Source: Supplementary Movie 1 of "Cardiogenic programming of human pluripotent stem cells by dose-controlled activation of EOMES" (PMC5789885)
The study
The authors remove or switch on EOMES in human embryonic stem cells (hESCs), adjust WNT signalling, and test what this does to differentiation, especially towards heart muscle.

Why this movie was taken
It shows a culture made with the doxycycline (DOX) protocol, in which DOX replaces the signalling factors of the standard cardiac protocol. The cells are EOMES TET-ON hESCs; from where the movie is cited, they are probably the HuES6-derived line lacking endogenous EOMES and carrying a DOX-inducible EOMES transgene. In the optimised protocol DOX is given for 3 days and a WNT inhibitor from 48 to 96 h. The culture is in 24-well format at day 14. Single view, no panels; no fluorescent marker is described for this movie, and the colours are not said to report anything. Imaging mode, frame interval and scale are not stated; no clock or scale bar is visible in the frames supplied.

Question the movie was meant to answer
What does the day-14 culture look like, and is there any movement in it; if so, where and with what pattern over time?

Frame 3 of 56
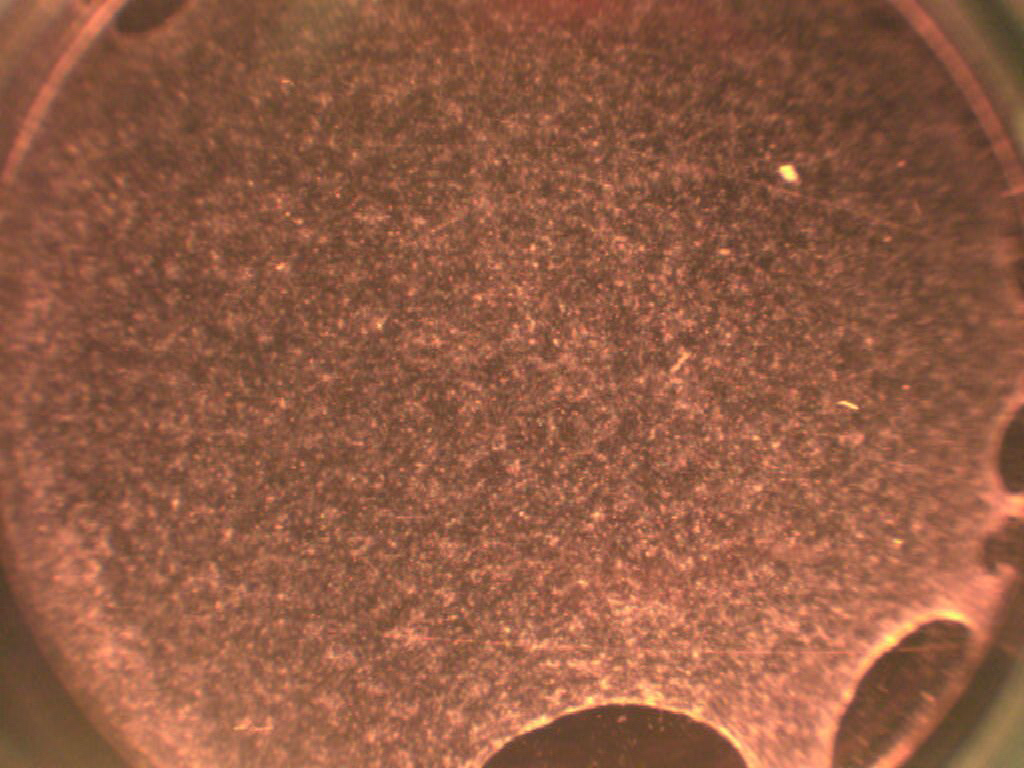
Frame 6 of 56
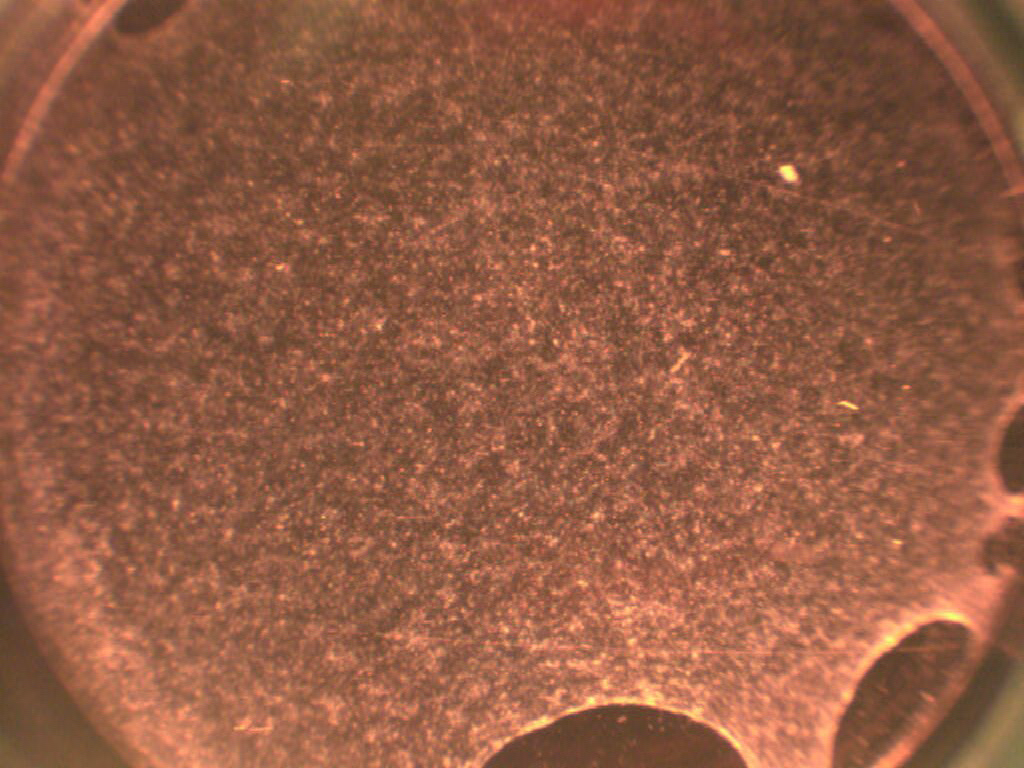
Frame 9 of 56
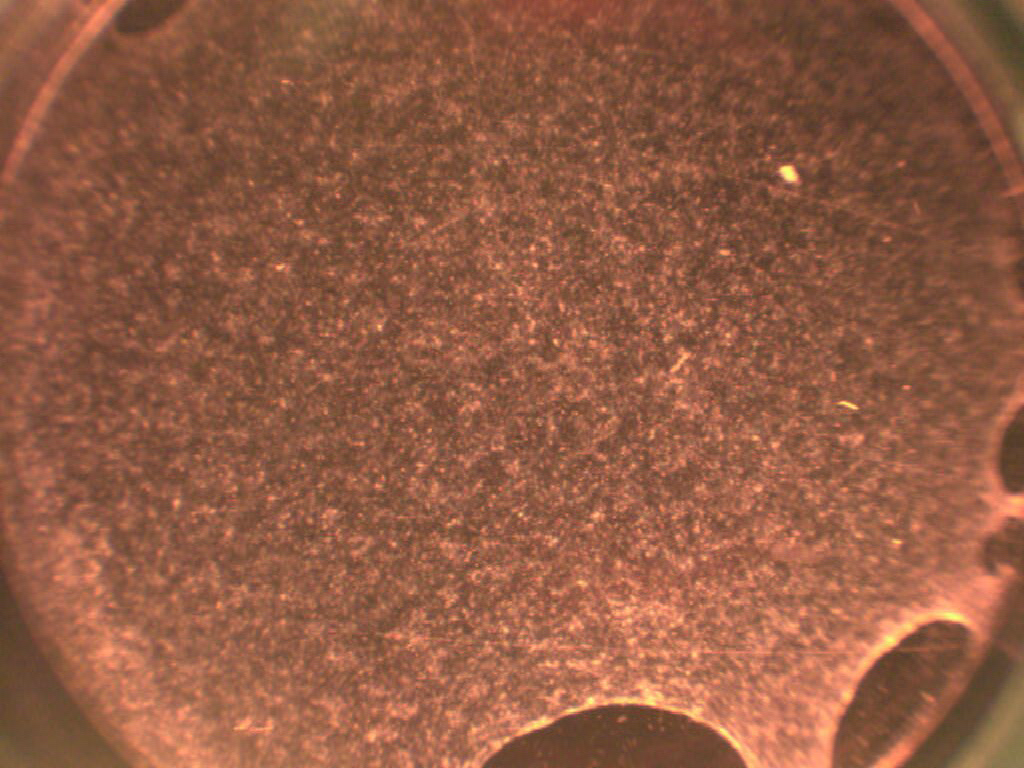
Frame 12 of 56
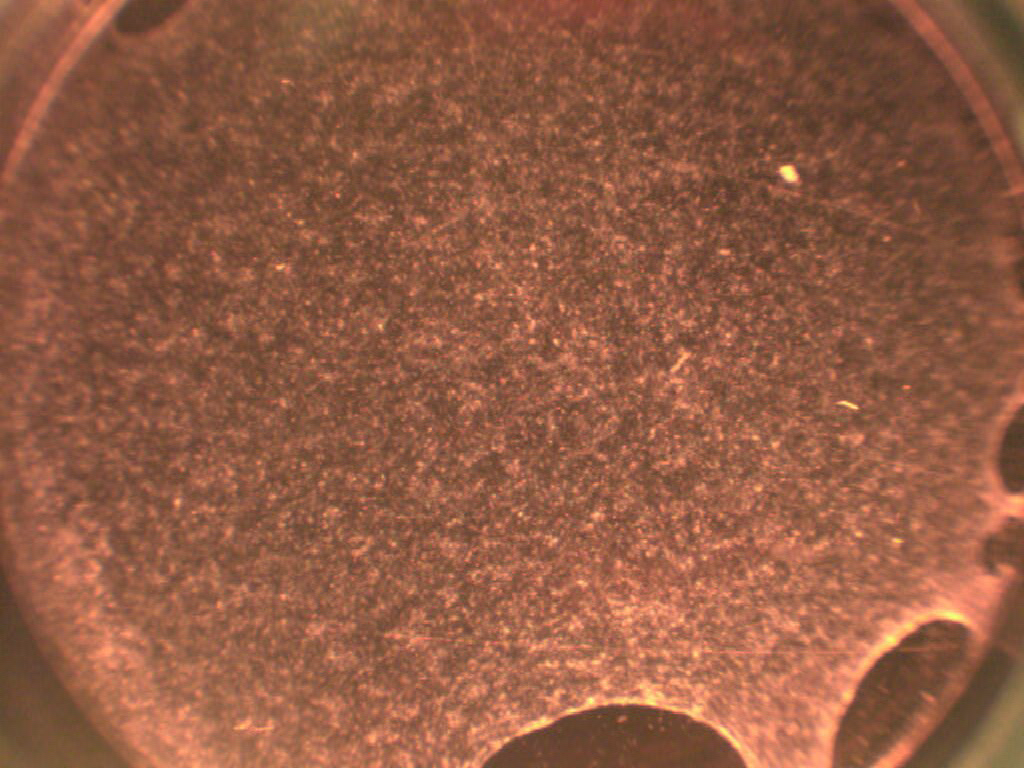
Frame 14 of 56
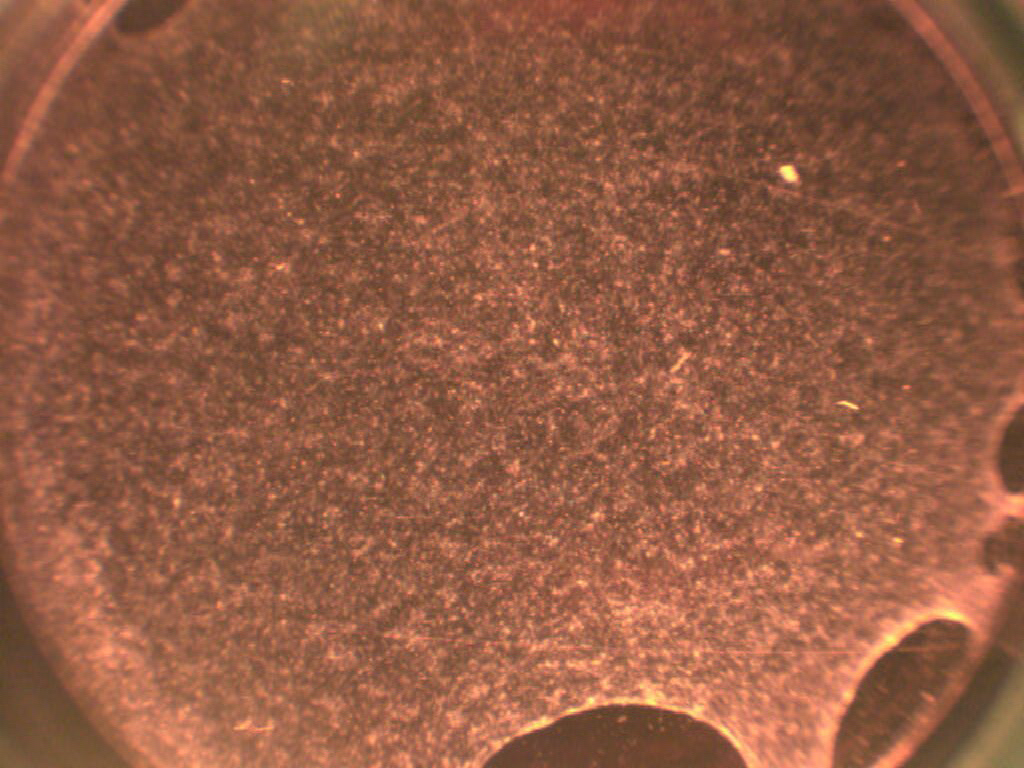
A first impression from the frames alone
A hooked contraction wave turns clockwise about nearly the same place for several beats, suggesting spontaneous re-entry in a day-14 EOMES-induced heart sheet. The notes follow a stretched band with a free inner end. It curls clockwise into the centre before the next front leaves (launches near frames 3, 26, 39 and 53). Its place and handedness recur, and the background says nothing of rotating activity. Established knowledge: a simple pacemaker in uniform tissue sends closed rings, while a free end that curls back is the geometry of a spiral wave. Inference: excitation re-enters recovered tissue and sustains itself. Strain is only a proxy for voltage, and the strokes are too small to see in the contact sheets, so this rests on the displacement followed in the notes. A pacemaker beside a one-sided slow patch remains possible.

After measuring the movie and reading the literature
Contraction wave circles back in lab-grown heart sheet
In one dish of human stem-cell heart muscle described only as beating, the contraction wave broke and curled back to its own starting point before each of the next three beats, the pattern expected of a re-entrant rhythm, although electrical activity was not recorded.

The decisive test, voltage or calcium imaging with a field shock, cannot be done here. What follows is contraction geometry in one well over three circuits.

The movie shows a day-14 sheet of human heart muscle made by switching on EOMES, cited by its authors for beating. The first reader saw a hooked wave turning clockwise and proposed re-entry, where a wave returns to tissue it has crossed and starts the next beat.

I tracked cell texture and mapped local shortening. A synthetic contraction was recovered correctly, two motion estimators agreed, and red and blue channels agreed until frames were shuffled. The pattern is real.

In the lower left, contraction leaves a compact core as an arc that does not close. Its lower end runs clockwise round the bottom, turns up on the left and re-enters the core, which then contracts again. This happened before three of three following beats. Peak times rise in order and fill each interval: 4.1 to 26.6, 26.6 to 39.7, 39.7 to 54.2.

Timing is the strongest evidence. The interval changes from 22.5 to 13.1 and 14.5 frames, yet the core follows arrival at the left gate by 3.4-3.6 frames. A coarser marker, shortening rate, keeps the order but gives lags of 4, 2 and 3. I chose the path after seeing the maps. A free-running pacemaker should not track arrival; one captured by the wave would. A synthetic ring wave stayed a ring.

The reader's single hook needs amending. The upper end curls the opposite way and joins the lower on the left in two of three cycles. Phase maps show two opposite centres and no net rotation on outer rings, closer to a figure-of-eight with a dominant clockwise limb, though phase over three cycles is weak evidence. Four points on the right keep intervals of 17-19 frames, so the loop does not visibly drive that side; a second source was not tested.

Movie 2 has repeating fronts but no complete circuit in view; Movie 3 shows no resolved wave. Cause of the break and any link to EOMES are untested.

The passages, Fig. 2 and Supplementary Fig. 2 do not report wave pattern. Re-entry is well known: motion imaging showed it in human stem-cell sheets after a potassium-channel blocker, confirmed with voltage dye (PMC5715012), and it arises spontaneously in rat monolayers (PMC4452796). This is a probable, unreported new case. Its use is a caution: in this well, 'beating' may be re-entry rather than pacemaking.

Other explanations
1. Pacemaker beside a one-sided slow or blocked patch: about 15%. For: outer rings close; the core is a compact spot. Against: the front reaches the core before 3 of 3 launches, and launch follows arrival although the interval changes from 22.5 to 13.1 frames. A free-running pacemaker should not track this; one captured by the arriving wave would, and cannot be told apart here.

2. Mechanical artefact, a passive patch stretched by its neighbours: under 5% for the whole pattern. For: it could fake the paired singularities. Against: a coherent shortening band moves through the patch and into the core at several window sizes and in separate colour channels.

3. Image or estimator artefact: under 1%.

4. Time aliasing reversing the direction: about 2%. Fronts move smoothly about 10 px per frame over cycles of 13-23 frames. It would alter direction, not the open front.

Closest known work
Nearest: PMC5715012 (opened). Spiral re-entry, anchored and wandering, in human iPSC heart-cell sheets, detected by motion imaging and confirmed by voltage dye. Same: motion-only detection of rotation in human stem-cell heart tissue. Differs: multilayer mixed-cell sheets after the hERG blocker E-4031; untreated sheets gave one-way waves. Left as new: a single example without a described blocker, in an EOMES-programmed culture at day 14.

PMC4452796 (opened): spontaneous re-entry in neonatal rat monolayers with an uneven loop; about 5% of cultures on glass. Differs: rat primary cells, dye.

PMC7210299 (opened): human iPSC monolayers with front instability and possible re-entry; cites Kadota 2012, a re-entry model in human pluripotent cardiac sheets, which I know only by title and which may be closer. Differs: replated and paced.

PMC5339708 (opened): hESC heart monolayers conduct at about 35 mm/s at day 18; keyword search found no re-entry.

PMC5509676 (abstract only): induced rotors in hESC atrial sheets. PMC7070090 (abstract only): spontaneous circulating waves in iPSC tissue rings.

PMC9299844 and PMC7511828 (opened): motion analysis of human monolayers; keyword search found no re-entry.

A search for EOMES with re-entry found nothing on point.

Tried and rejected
A single net rotation round the core: not supported; smallest and outer rings carry zero, middle rings -1 only part of the time. A constant lag by shortening rate: not as tight, 2-4 frames. A dominant-period map: distorted by three irregular beats, not used. Left-side points outside the core have mixed intervals (14-26 frames), not explained. The first frame-to-frame script saw mainly camera panning in movie 2 and gave no movie 3 result; replaced. Speed in mm/s: impossible without the frame interval. A separate source on the right was not tested; mean core interval (16.7 frames) is close to the right side's 17-19, so a truly separate rhythm is not shown.

